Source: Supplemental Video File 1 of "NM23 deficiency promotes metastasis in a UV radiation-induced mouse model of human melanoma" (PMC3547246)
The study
The authors cross mice overexpressing hepatocyte growth factor (HGF+) with mice lacking one copy of nm23-m1 and nm23-m2, irradiate newborns with UV, and compare the resulting melanomas. They establish three cell lines from back skin tumours of each genotype (HGF+: A-T1, A-T2, A-T3; HGF+ × [m1m2]+/−: B-T2, B-T5, B-T6).

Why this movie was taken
It is part of a scratch assay comparing movement of the six lines. Confluent cells were kept 24 h without fetal calf serum, scratched with a 200 µl pipette tip, washed and filmed. The file order suggests line A-T1 (HGF+), but neither caption nor frames name the line, so line and genotype are unsure. One greyscale transmitted-light panel; no fluorescent marker is described. Methods: one image every 30 min over 24 h, which fits the 48 frames. No clock or scale bar in the frames.

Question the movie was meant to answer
How do cells of this line move after the scratch, as a sheet or individually, and how much of the gap do they cover?

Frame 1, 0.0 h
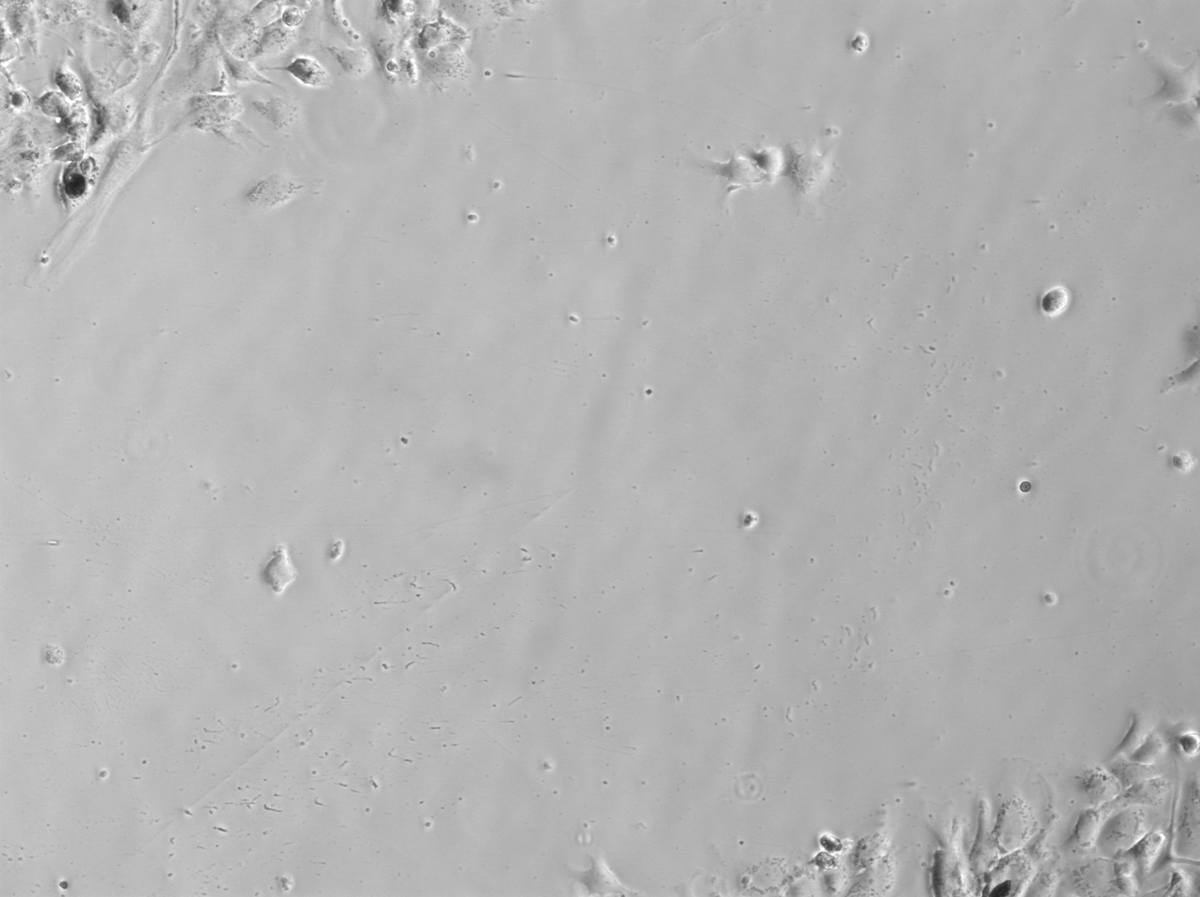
These are mouse melanoma cells, tumour cells of the pigment-cell lineage, grown to confluence and starved of serum before a pipette tip cleared a broad diagonal gap. Two edges of the monolayer survive in this field, in opposite corners. A cell at such an edge has lost neighbours on one side. In other systems this lets it polarise: Rac-driven actin assembly pushes out a lamellipodium, new adhesions grip the substrate, and myosin pulls the rear along. If cell–cell junctions hold, followers are drawn forward as a sheet; if they are weak, cells leave singly. NM23 proteins are nucleoside diphosphate kinases known to restrain motility in several tumour cells, hence the comparison between genotypes, though this line's genotype is uncertain. Serum starvation should limit proliferation, so coverage would mostly reflect movement.

At this moment the gap is almost empty. The edges are ragged: spindle-shaped and broad, granular cells are packed loosely, and a few at the lower edge already have thin, flat margins facing the open space. A long, stretched cell reaches out from the opposite edge. The few spread cells stranded in the gap probably survived the scratch; rounded ones may be loosely attached or dying. One frame cannot show whether any are migrating.

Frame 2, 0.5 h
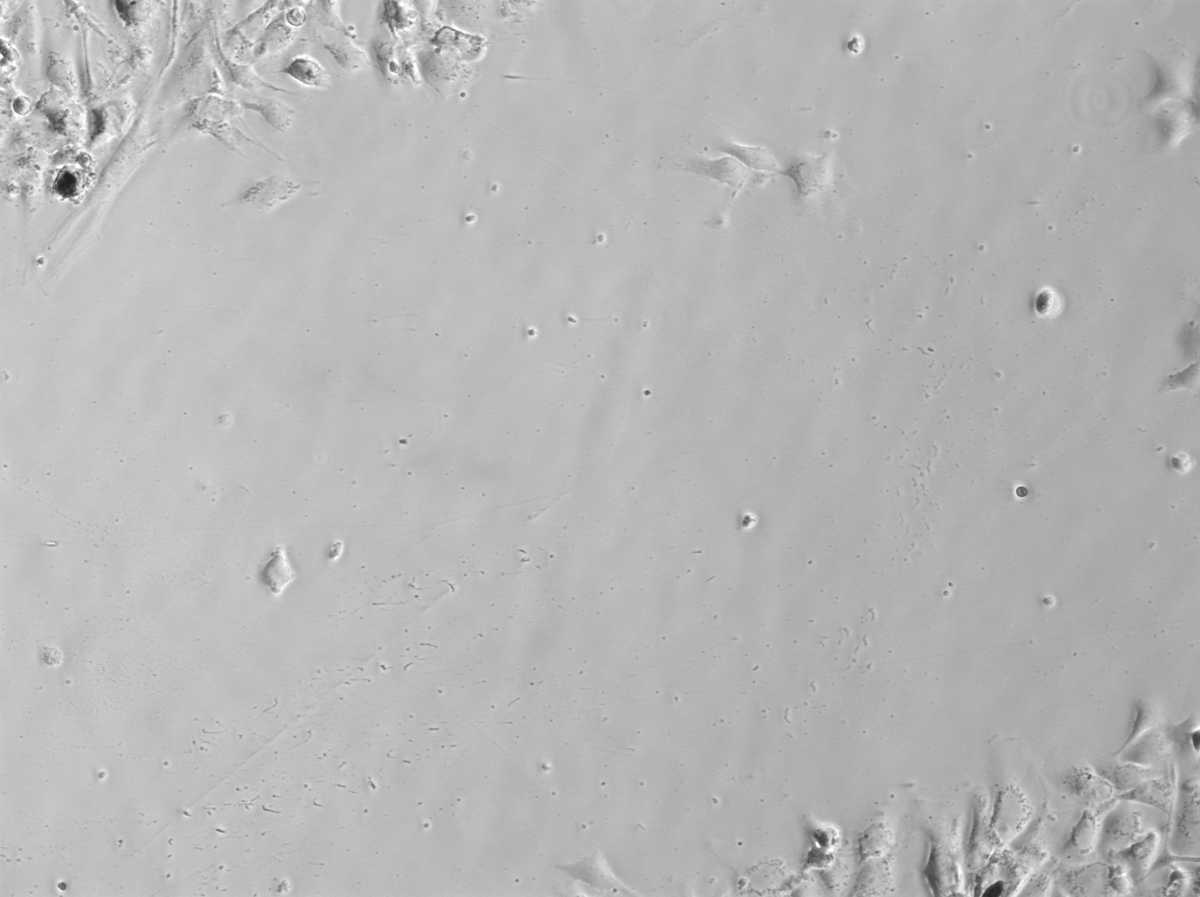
The edge cells are beginning to respond by pushing out protrusions, while their bodies have hardly moved. At the lower edge, a granular cell extends its thin, almost granule-free lamella farther into the gap, ahead of a body that advances only slightly. Its spindle-shaped neighbour reaches farther out and flattens, and another margin cell broadens into a fan. This order, membrane first and body later, fits actin-driven protrusion with new adhesions forming before myosin pulls the body forward. The molecules themselves are not visible here.

The cells stranded in the gap are active too: the compact, rounded cell in the small group has spread into an elongated shape, and its neighbour sends out a longer process. That compact cell was therefore alive, and probably re-spreading after the scratch. The isolated kite-shaped cell is unchanged.

On the opposite side, one edge cell extends a thin process, but the long, stretched cell barely advances. Gap coverage has hardly increased, and this uneven, cell-by-cell start does not yet settle whether the cells will move as a sheet.

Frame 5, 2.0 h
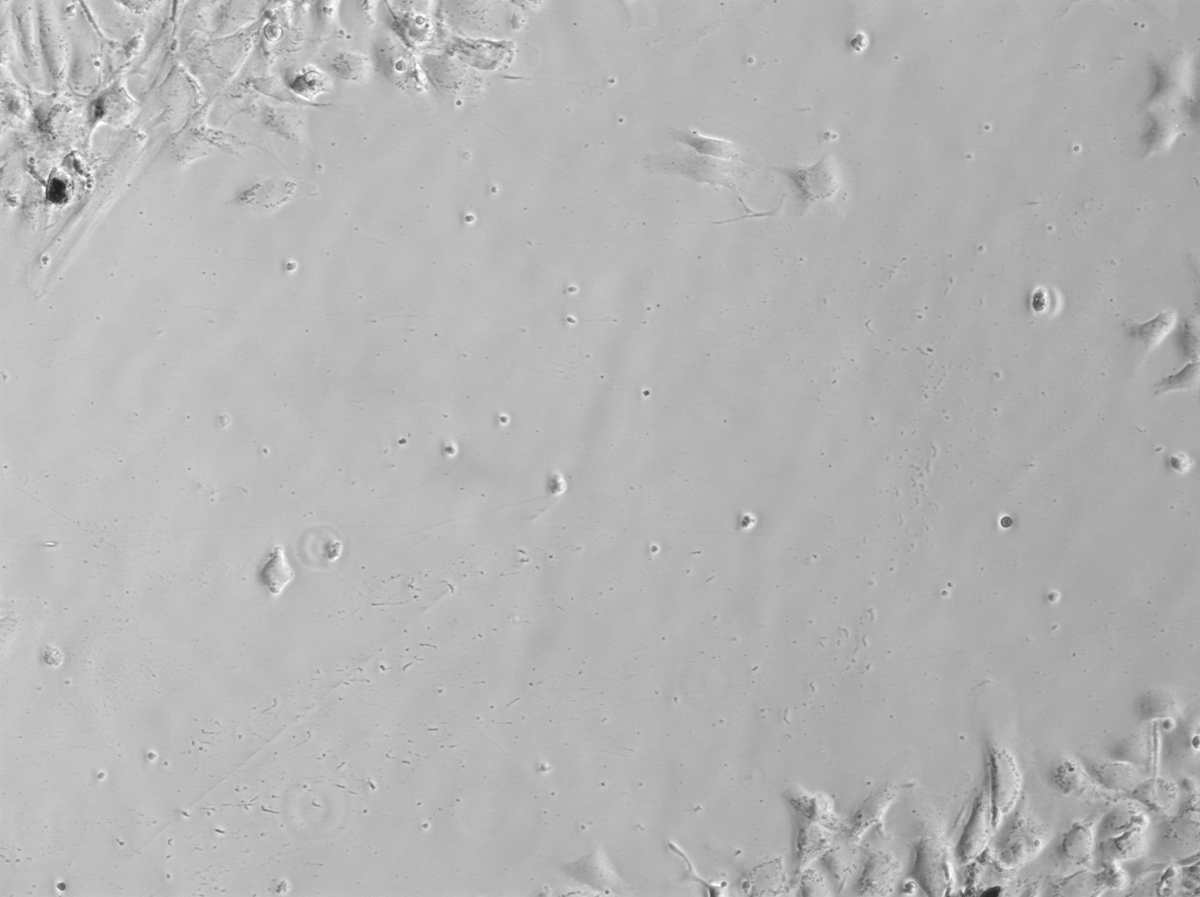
The melanoma cells are still spreading and polarising more than they are travelling, and each does so on its own schedule. At the lower edge, the granular cell with the broad lamella becomes narrower and more elongated: its membrane reaches clearly farther into the gap, while its body follows by less. A compact neighbour flattens within the first half hour and then points a process outward, and another slender process appears beside the edge later. This suggests that adhesion and polarity are being built cell by cell, probably through local actin assembly, with no shared front.

In the gap, one stranded cell flattens into a wide, thin sheet while a process from the group forks along the substrate. A polarised cell enters from the side by 1.5 h and advances again by 2.0 h, the clearest individual movement so far. The opposite edge lags: its long cell and nearby granular cell hardly move, although a margin cell broadens forward. Coverage remains small, and individual movement now looks likelier than sheet migration.

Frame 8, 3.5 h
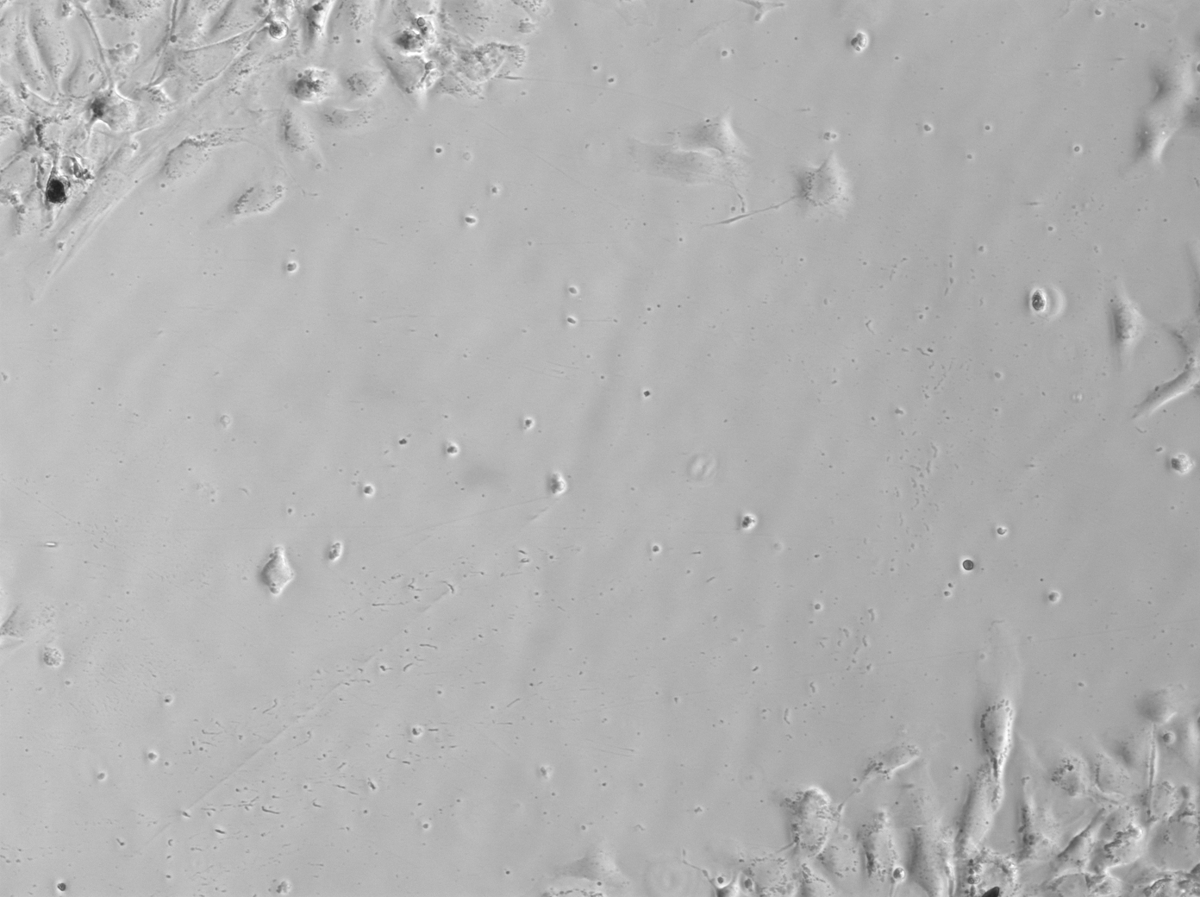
The leading melanoma cells at the lower edge have moved from mainly spreading to travelling: their bodies now follow their protrusions. The granular cell with the broad lamella advances at each step. Its thin front pushes farther into the gap, while its body moves forward and narrows behind into a stalk, with a spindle-shaped cell close at its rear. A granular neighbour also moves out, but trails a thin tether to the edge. Such tails suggest that rear adhesions are releasing more slowly than myosin-driven contraction pulls the body forward, or that a cell contact persists. A slender process beside them shrinks back, so not every protrusion leads to movement.

The cell that entered from the side advances, then turns and elongates along a new axis, showing independent steering. At the opposite edge, two granular cells elongate and loosen from their neighbours, but the long, stretched cell stays put. Inside that edge, a cell rounds up at 2.5 h and is replaced by two adjacent bodies at 3.0 h, probably a division, although debris beside it makes this less than certain. The kite-shaped cell is still static. Coverage remains small, gained by single cells or short files.

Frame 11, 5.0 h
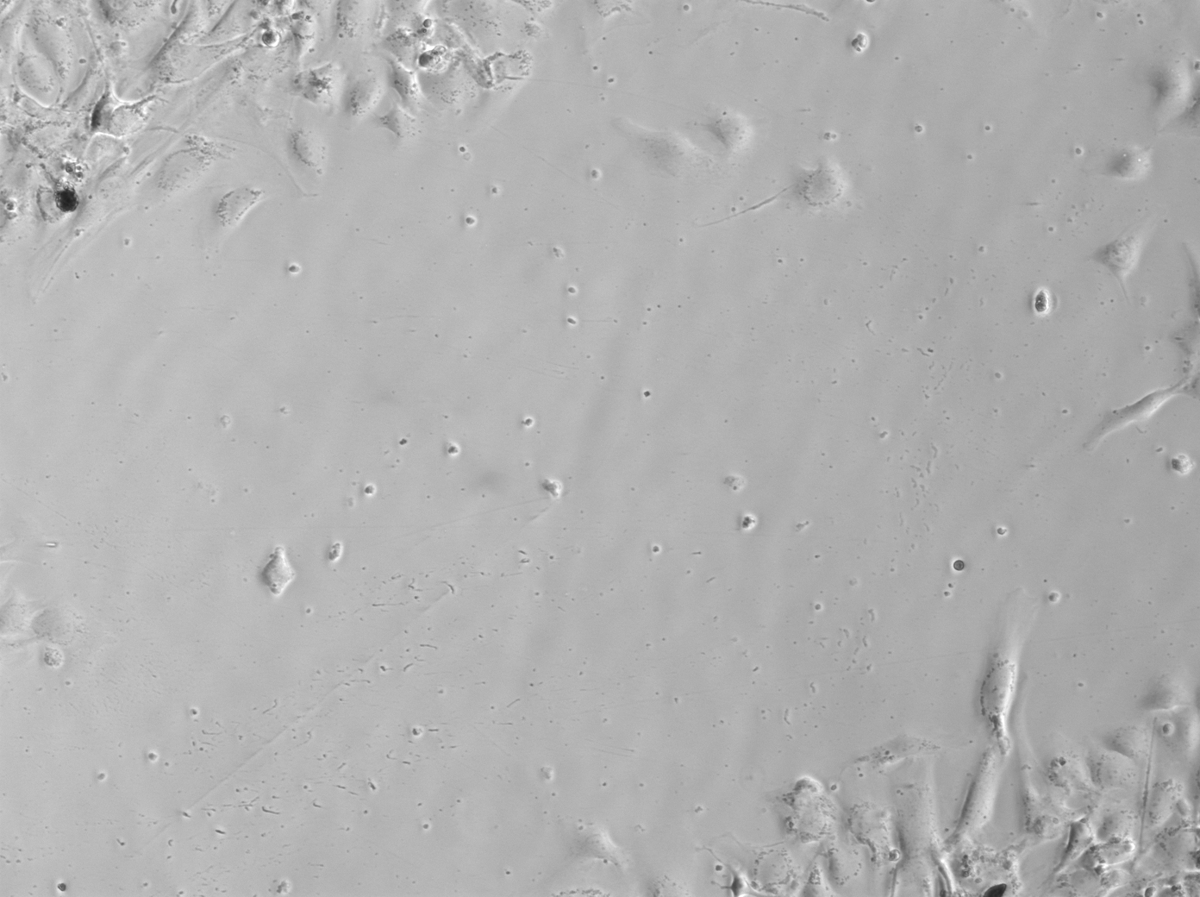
Single-cell migration is becoming the main mode, with polarity repeatedly rebuilt. The clearest example is the cell that entered from the side: it thins into a spindle, opens a fan at the end nearer the upper edge with a tail behind, then travels that way and shortens. This fits Rac-driven protrusion moving to a new front and myosin retracting the rear. It runs along the gap more than across it, so motility does not always add coverage. Nearby, another cell stretches away from its neighbours and detaches, evidence of weak contacts.

At the lower edge, the granular leader advances steadily and the spindle cell keeps up, perhaps through a retained junction or by following the leader's track. Its tethered neighbour loses its tail and flattens alongside the edge. In the stranded group, the branch of the forked strand breaks into beads and is gone by 4.0 h, while the strand itself stays attached to the neighbouring granular cell.

At the upper edge a cell divides: it is round at 4.0 h, two joined bodies at 4.5 h and two spreading cells at 5.0 h. S and G2 together usually last longer than 4 h in mammalian cells, so this one had probably left G1 before filming and the starvation had not stopped it. Elsewhere on that edge, one granular cell pivots and forms a thin lamella facing the gap, but the long cell stays put, as does the kite-shaped cell. Coverage remains small.

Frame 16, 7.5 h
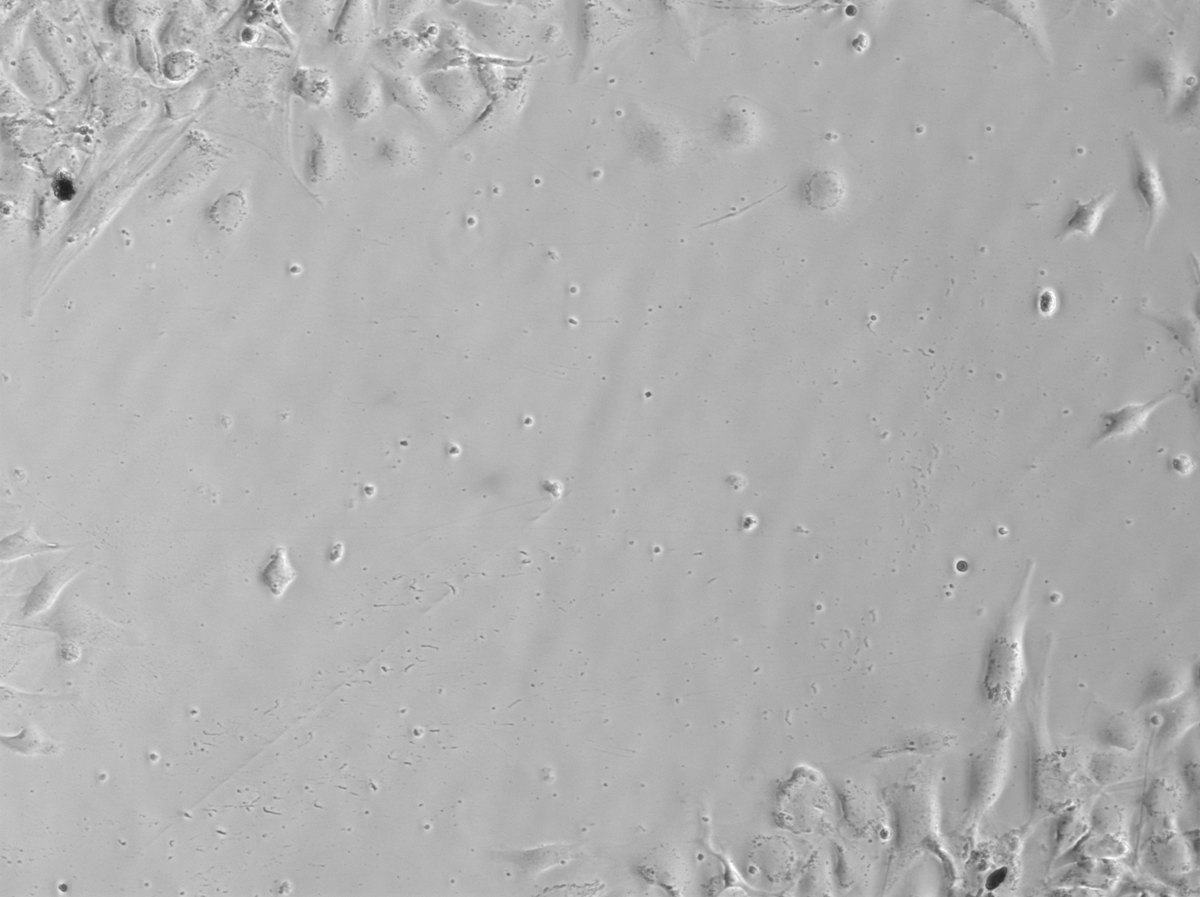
The melanoma cells are cycling between polarised crawling and pauses, each on its own schedule. At the lower edge, the leader slows: its broad front narrows to a point that gains only modestly, while its rear stalk shortens and its link to the spindle cell thins. This fits myosin pulling in the rear, and it weakens the idea of a firm junction drawing the follower along. Beside them, a slender process pushes well into the gap from a granular cell whose body stays behind.

Two solitary cells near the side edge pass each other in opposite directions without sticking, the clearest sign yet of independent steering. In the stranded group, by contrast, one cell becomes a symmetric disc and leaves its tail on the substrate, probably a torn retraction fibre; its neighbours also round out, suggesting lost polarity.

At the opposite edge, one granular cell loses its directional lamella and rounds, while the long cell's tip creeps forward. More single cells enter near the motionless kite-shaped cell, but the gap remains mostly open.

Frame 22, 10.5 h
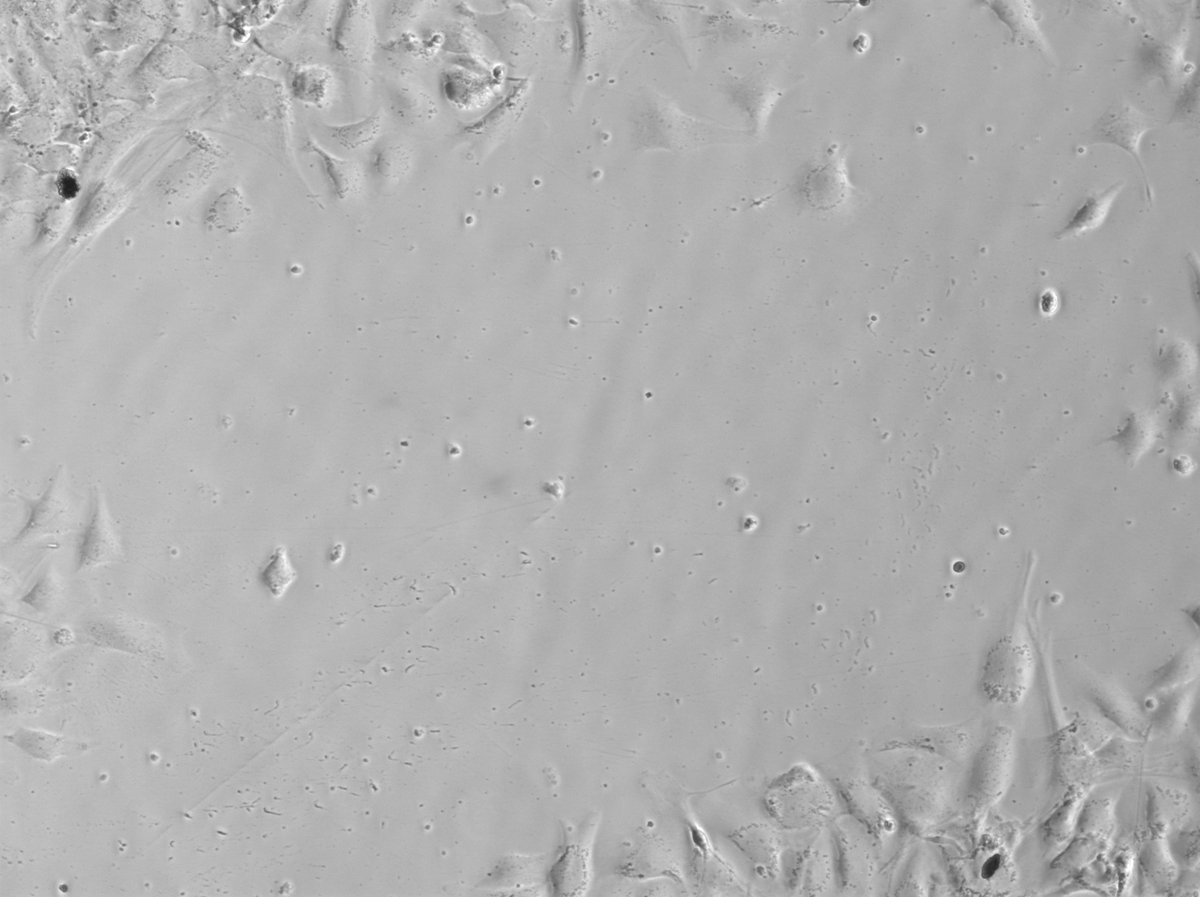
The melanoma cells keep rebuilding polarity, and the little ground gained here comes from many separate cells and not from the leader. The lower-edge leader stalls: its front thins to a narrow process whose tip barely moves after 9.0 h, while the granular body broadens in place. Its link to the spindle cell is no longer evident, and that follower stays behind. Protrusion persists without traction, so probably front adhesion or rear contraction is no longer moving the body. The neighbour's slender process advances until it meets the leader's flank, perhaps guided by contact.

In the stranded group, polarity partly returns. The rounded neighbours become angular and extend processes, and the disc-shaped cell pushes out a small protrusion while keeping its disc shape. The fibre it left behind shortens and fragments.

At the side, one of the two cells that passed each other keeps heading for the upper edge, opens a broad fan at that end with a long tail behind, and then slows. Another cell there loses its elongated form. More cells enter near the kite-shaped cell, which still does not move. At the upper edge a cell rounds up at 8.5 h and is two unequal bodies at 9.0 h, probably a second division at that edge, though the products crowd into debris and never separate cleanly. The gap stays mostly open.

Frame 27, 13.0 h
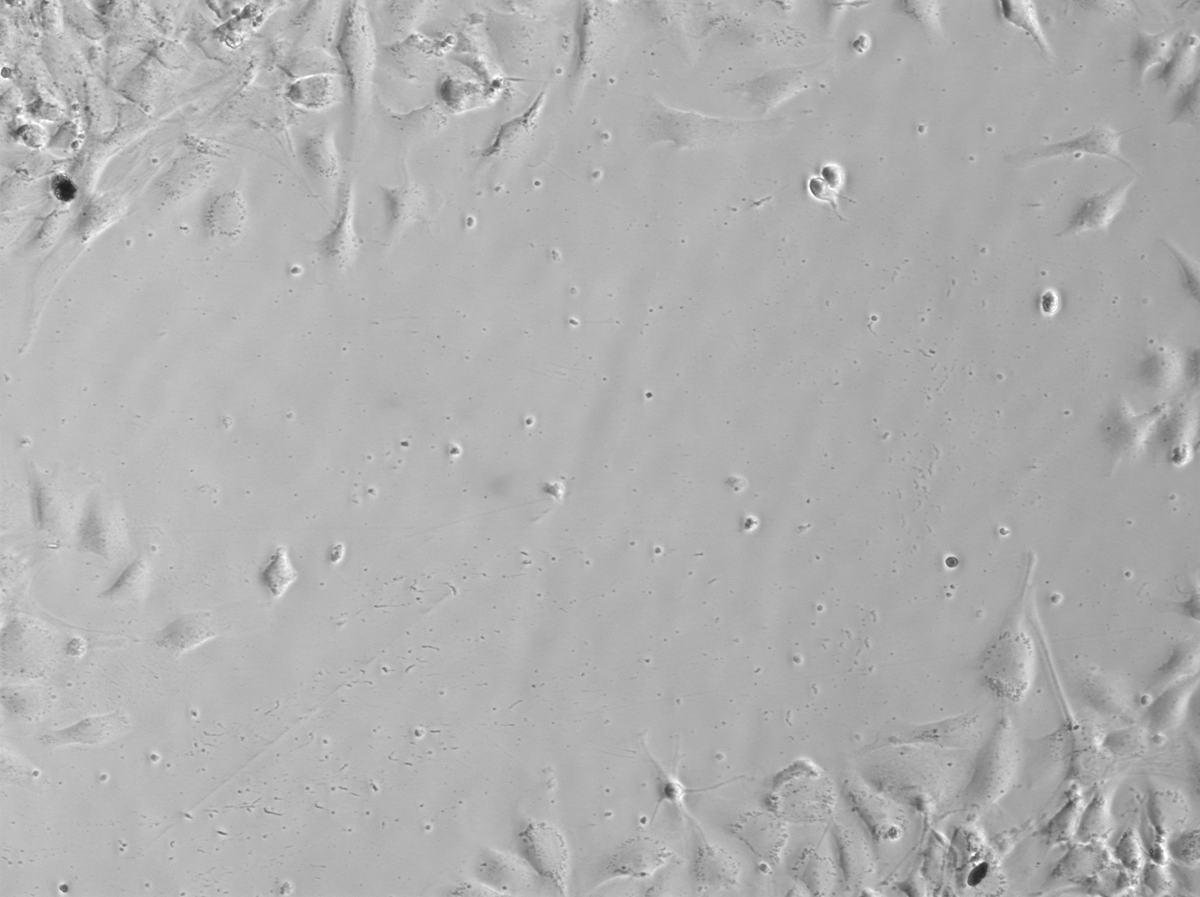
The melanoma cells are dividing in open space as well as inside the edges. The disc-shaped cell of the stranded group stays spread until 12.0 h, rounds up by 12.5 h, and by 13.0 h is two similar rounded bodies joined side by side, with thin fibres still on the substrate. This speed and symmetry fit mitosis and cytokinesis better than death. Its long, unpolarised disc phase may therefore have been a cell preparing to divide, though that link is a guess. At the side edge, another cell contracts at 11.5 h, is a pair at 12.0 h and is flattening again by 12.5 h, so it has divided too. Coverage is not purely migration.

The upper edge, which lagged, now supplies the clearest advance. A granular cell crawls steadily into the gap, ending with a broad front and a long trailing process; its neighbour moves out beside it, elongates, then becomes angular, probably repolarising. On the far side of the gap, two of the cells that came in from outside the field move out toward the still-static kite-shaped cell, one of them behind a broad thin front.

The lower-edge leader remains stalled. Farther along that margin, a cell contracts to a small body with several thin radiating processes, perhaps because no front dominates. The gap remains mostly open.

